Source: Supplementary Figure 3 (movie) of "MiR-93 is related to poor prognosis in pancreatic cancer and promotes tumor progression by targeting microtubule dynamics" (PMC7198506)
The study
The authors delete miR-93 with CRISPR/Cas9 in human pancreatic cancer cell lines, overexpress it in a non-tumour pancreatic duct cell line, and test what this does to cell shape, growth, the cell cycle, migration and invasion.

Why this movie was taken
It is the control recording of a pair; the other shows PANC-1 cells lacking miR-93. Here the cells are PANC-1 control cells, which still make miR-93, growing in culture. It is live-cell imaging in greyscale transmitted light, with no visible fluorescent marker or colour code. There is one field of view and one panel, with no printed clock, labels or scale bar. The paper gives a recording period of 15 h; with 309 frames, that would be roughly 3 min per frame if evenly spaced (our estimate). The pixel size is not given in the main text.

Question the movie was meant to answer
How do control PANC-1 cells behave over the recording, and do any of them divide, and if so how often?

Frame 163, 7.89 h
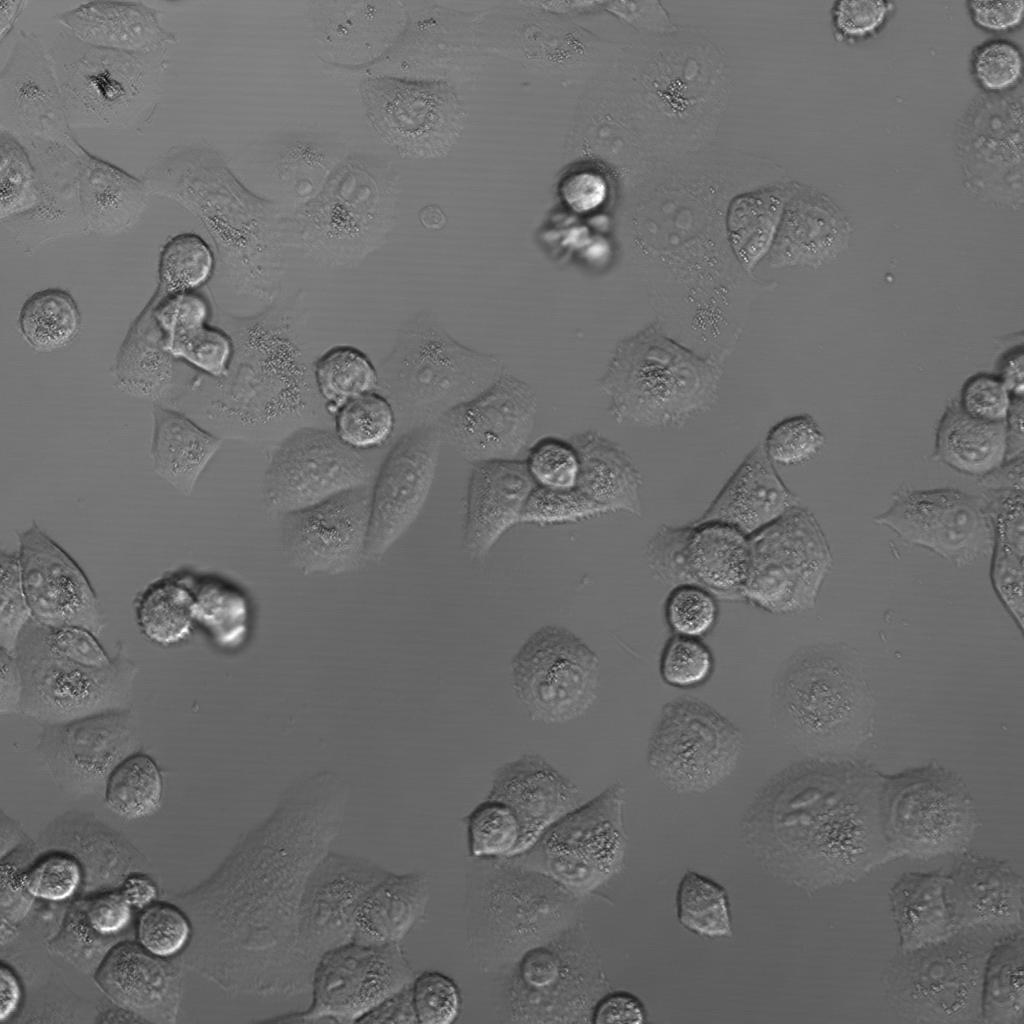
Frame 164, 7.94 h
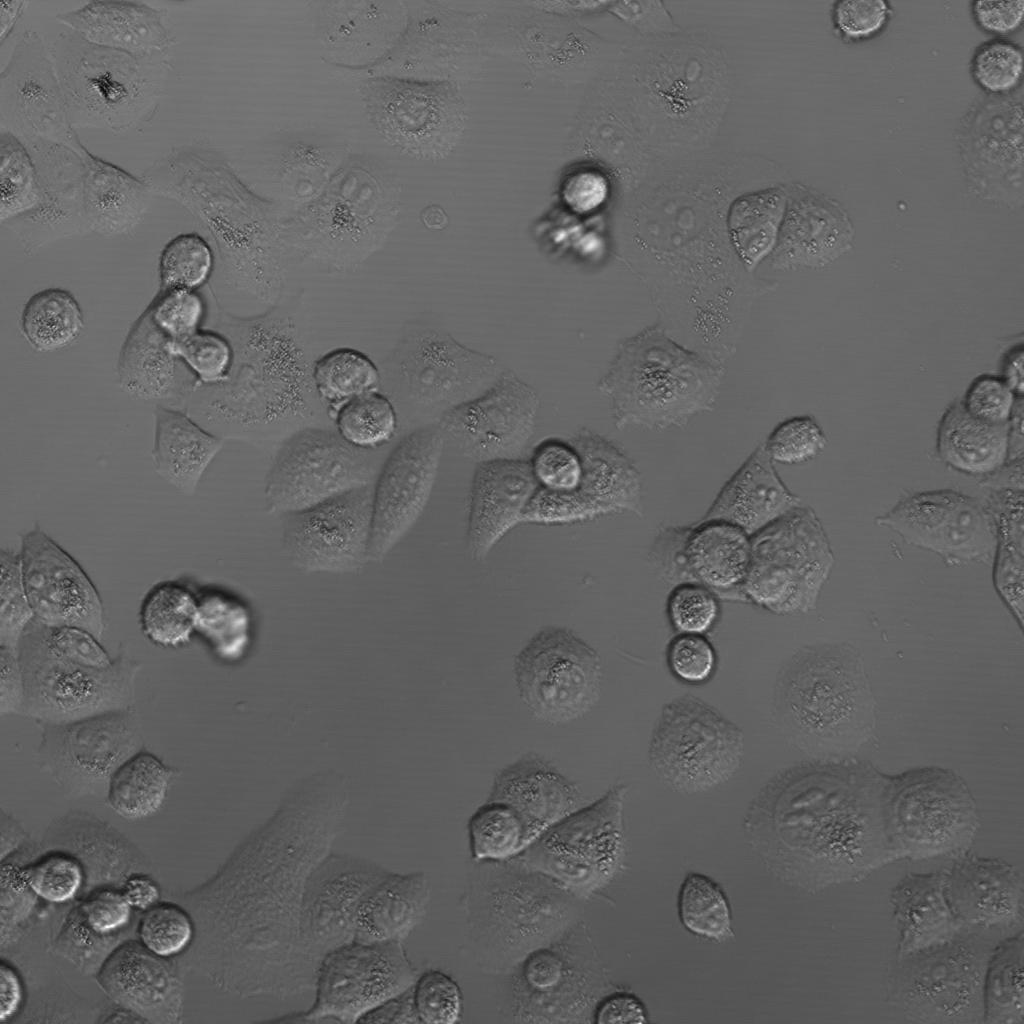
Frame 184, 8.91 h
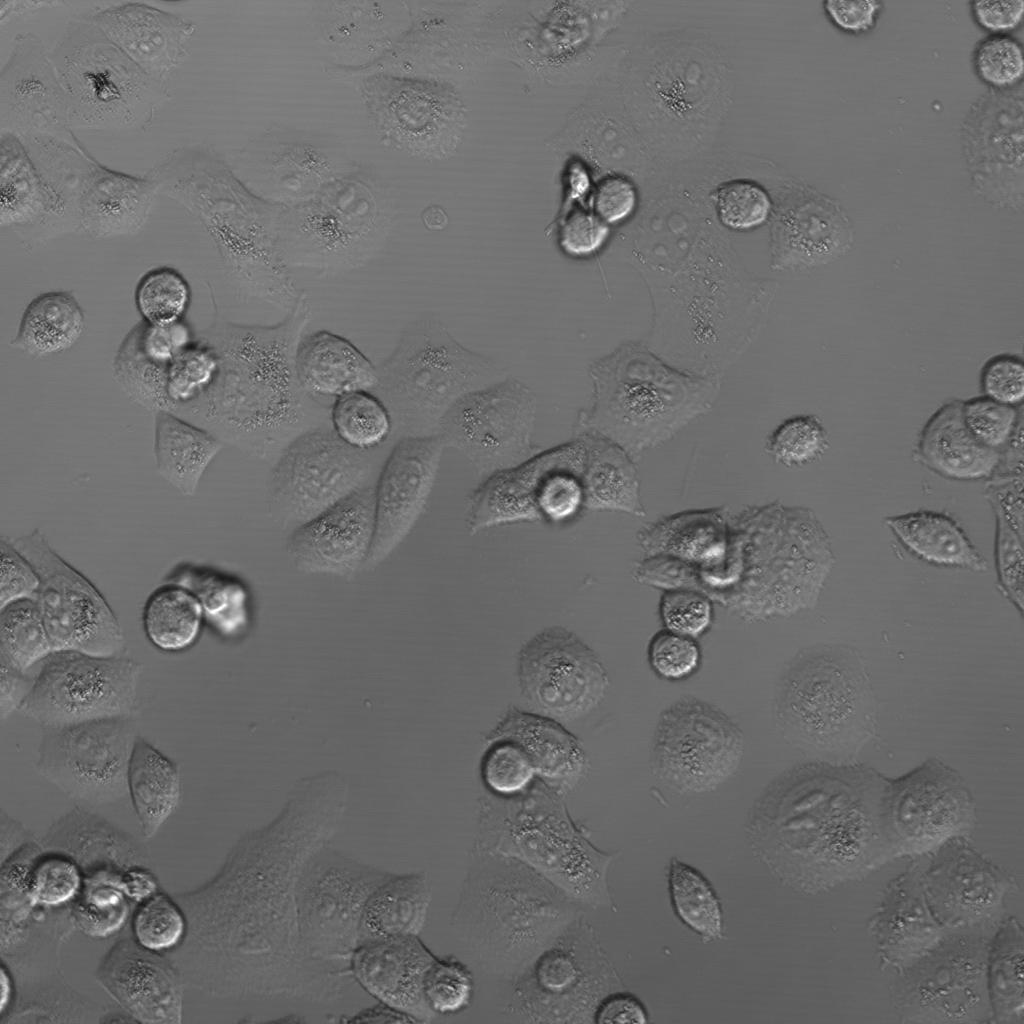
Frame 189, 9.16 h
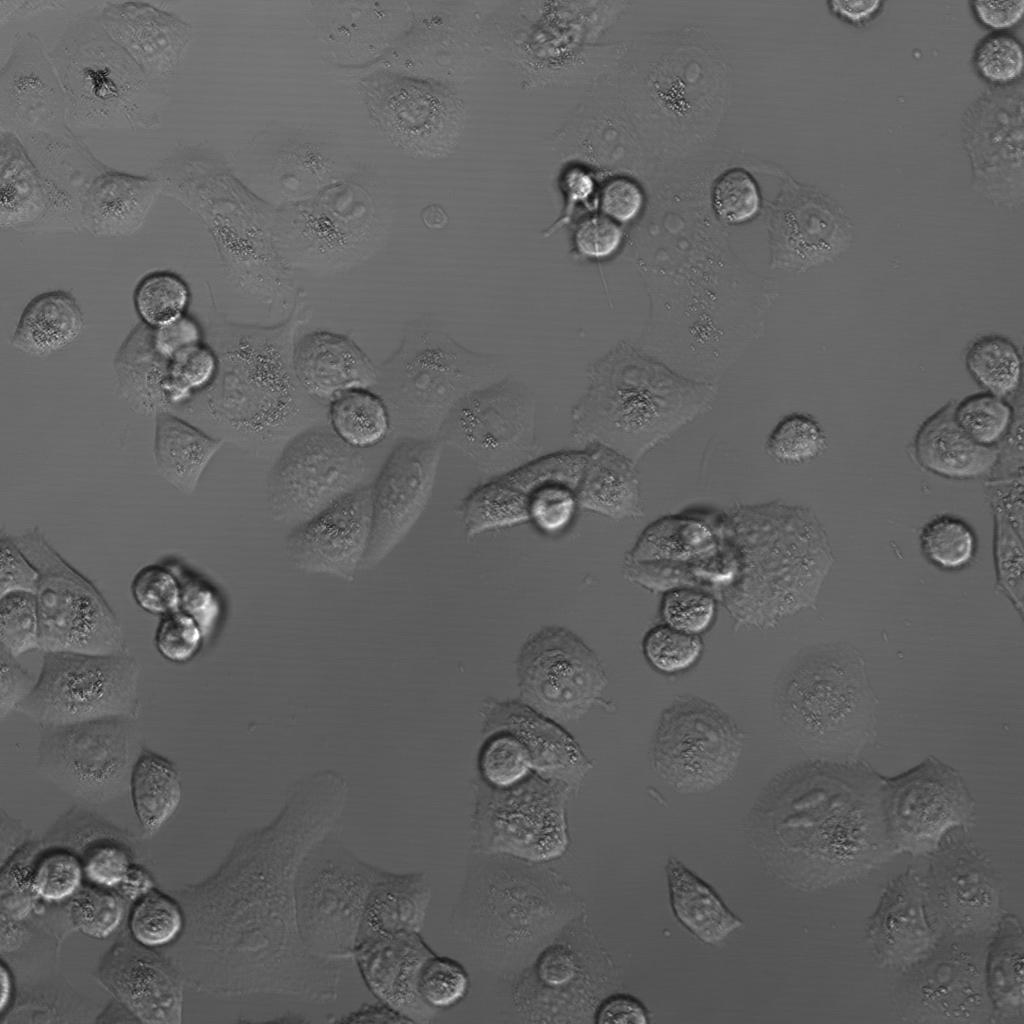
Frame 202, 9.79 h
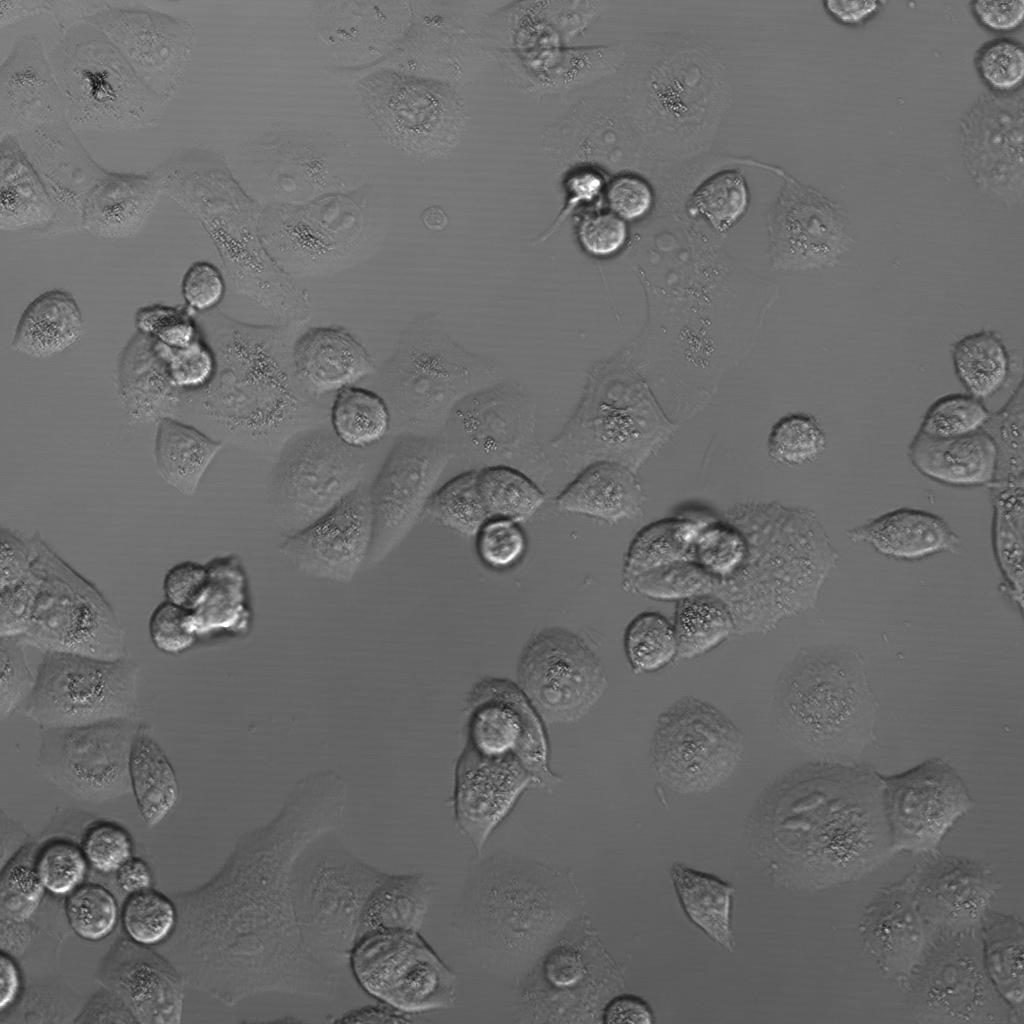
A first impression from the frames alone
Two well-formed spheres stay apart for over two hours, then coalesce into one larger sphere. In the frames, two smooth touching spheres are distinct from 8.13 to 9.84 h, press together near 10.23 to 10.42 h and are one larger sphere by 10.71 h that persists to 15 h. The delay matters. Inference: a long-open intercellular bridge that widens late, or true fusion of sisters, would both fit. Ingestion of one sister by the other should leave an internal boundary, which I cannot see. The merger also precedes or coincides with ballooning of the adjoining corpse, so membrane damage or corpse-driven fusion is a speculative alternative.

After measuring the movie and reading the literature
A divided cancer cell rejoins two hours later
In the control movie one pancreatic cancer cell splits into two round sisters that stay apart for about two hours and then flow back into one cell, and two other divisions in the same field may have been undone in the same way.

The tests that would prove the mechanism, cytoplasmic continuity before the merger and a nuclear count after it, cannot be run on this transmitted-light file. What can be checked supports the first reader's observation.

A spread cell rounds up beside a dying neighbour at about frames 114-122 and divides at 161-168. The two spheres are therefore sisters, which the reader had left open. They lie side by side with a clear notch for about two hours. From frame 209 the contact broadens; the outline becomes a peanut, then a bean, and a single ovoid by 217-218, which stays single to 15 h.

Sister radii of 19.5 and 21.0 px become one of 24.5 px: 1.76 times one sister's volume and 0.88 of the sum. The shortfall of 12%, with other fits giving 0.83-0.95, is against perfect conservation but far from the size of one sister. The waist grows from under 9 to 20 px, while that of a pair that does not merge stays under 8. A focus jump at frames 211-212 does not explain it, because broadening begins earlier and continues later.

The best explanation is late cytokinesis failure, with an uncut bridge that re-opened. The bridge and two nuclei are inferred. Fusion after full separation remains possible. Overlap, ingestion and compaction fit poorly. The corpse balloons after the merger. Contact alone is not enough: round cells in the knockout movie press together and part again.

Of 7 divisions scored in the field, this is 1 clear merger; 2 are likely, each with a possible remaining boundary; 1 is uncertain because two lobes return; 3 stay separate while followed. This is one field chosen by the authors, so no rate follows. The knockout movie, with no reported divisions, cannot test repetition.

The paper uses the movie for eight control divisions and does not mention rejoining. Fig. 3b shows about 4% binucleate control cells and more in the knockout, and CHMP4B is stronger in the knockout; no link to miR-93 can be drawn. Figure 2 shows no division fates.

Return of daughters to one round cell is reported in tumour spheroids and with chromatin bridges, and delayed regression in detached fibroblasts. What is left is a new case in an untreated flat culture of PANC-1, with a delay of about two hours. It matters mainly as a caution: a cleavage counted here need not yield two lasting cells.

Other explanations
1. Fusion of sisters after completed abscission: would look the same; not excluded; about 0.10. 
2. One sphere sliding over the other: should keep one sister's outline size and show two rims; instead radius rises to 24.5 px and they never part; about 0.03. 
3. Ingestion of one sister: should leave an inner round boundary; none seen at frames 216-240; about 0.02. 
4. Tight compaction of two whole cells: the bottom pair shows such a stage with a visible boundary (frames 258-266), so it can be detected; here none is seen after 215; about 0.05. 
5. Corpse-driven fusion: corpse ballooning follows the merger, and the bottom pair has no corpse beside it; unsupported, but a mechanical effect of the dying neighbour is not excluded. 
6. Focus jump: broadening precedes and outlasts it; does not explain the event.

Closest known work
Nearest: PMC5438690 (opened, passages): at the surface of tumour spheroids a cell in anaphase, whose daughters move, becomes 'a unique round cell' at 50-64 min, giving binucleate cells. Same: daughters return to one round cell in time-lapse. Differs: 3D spheroids, other lines, shorter delay. 
PMC6702736 (opened, passages): detached fibroblasts stall before abscission and some become binucleate by late furrow regression after re-adhesion. Differs: fibroblasts, imposed suspension; active Ras restored abscission there, which counts against a simple transfer to PANC-1 (KRAS-mutant, general knowledge). 
PMC13047055 (opened, passages): daughter re-coalescence in mouse stem cells with over-long chromosomes and chromatin bridges. 
PMC5412395 (opened, passages): review; v-Src causes furrow regression seen by time-lapse. 
Search results only, not opened: PMC5192180, PMC12217976, PMC5823655. 
Left as new: the cell line, the untreated 2D control culture, and the roughly 2 h delay.

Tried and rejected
Ellipse fit diverged in several frames and the first circle search saturated; replaced by a check. The fragmented cell is not a sister: it is a separate round cell already present before the mother rounded. A line across the lower sister at frames 188-208 continues outside the cell, so it is a fibre, not a septum. My earlier 'clear' score for the bottom pair is lowered to likely: a notch returns at 273-276 and oblique texture lines remain to 302. The upper-left pair becomes one sphere at 218-224 and re-spreads in one outline with two granule clusters, but faint lines between the halves at 250-264 leave a boundary possible. The third upper-left case shows two lobes again at 286-296. The left clump is a blebbing object from frame 1, not a division. A central cell and a right-hand cell overlapped too much to score. Five searches returned no report in PANC-1.

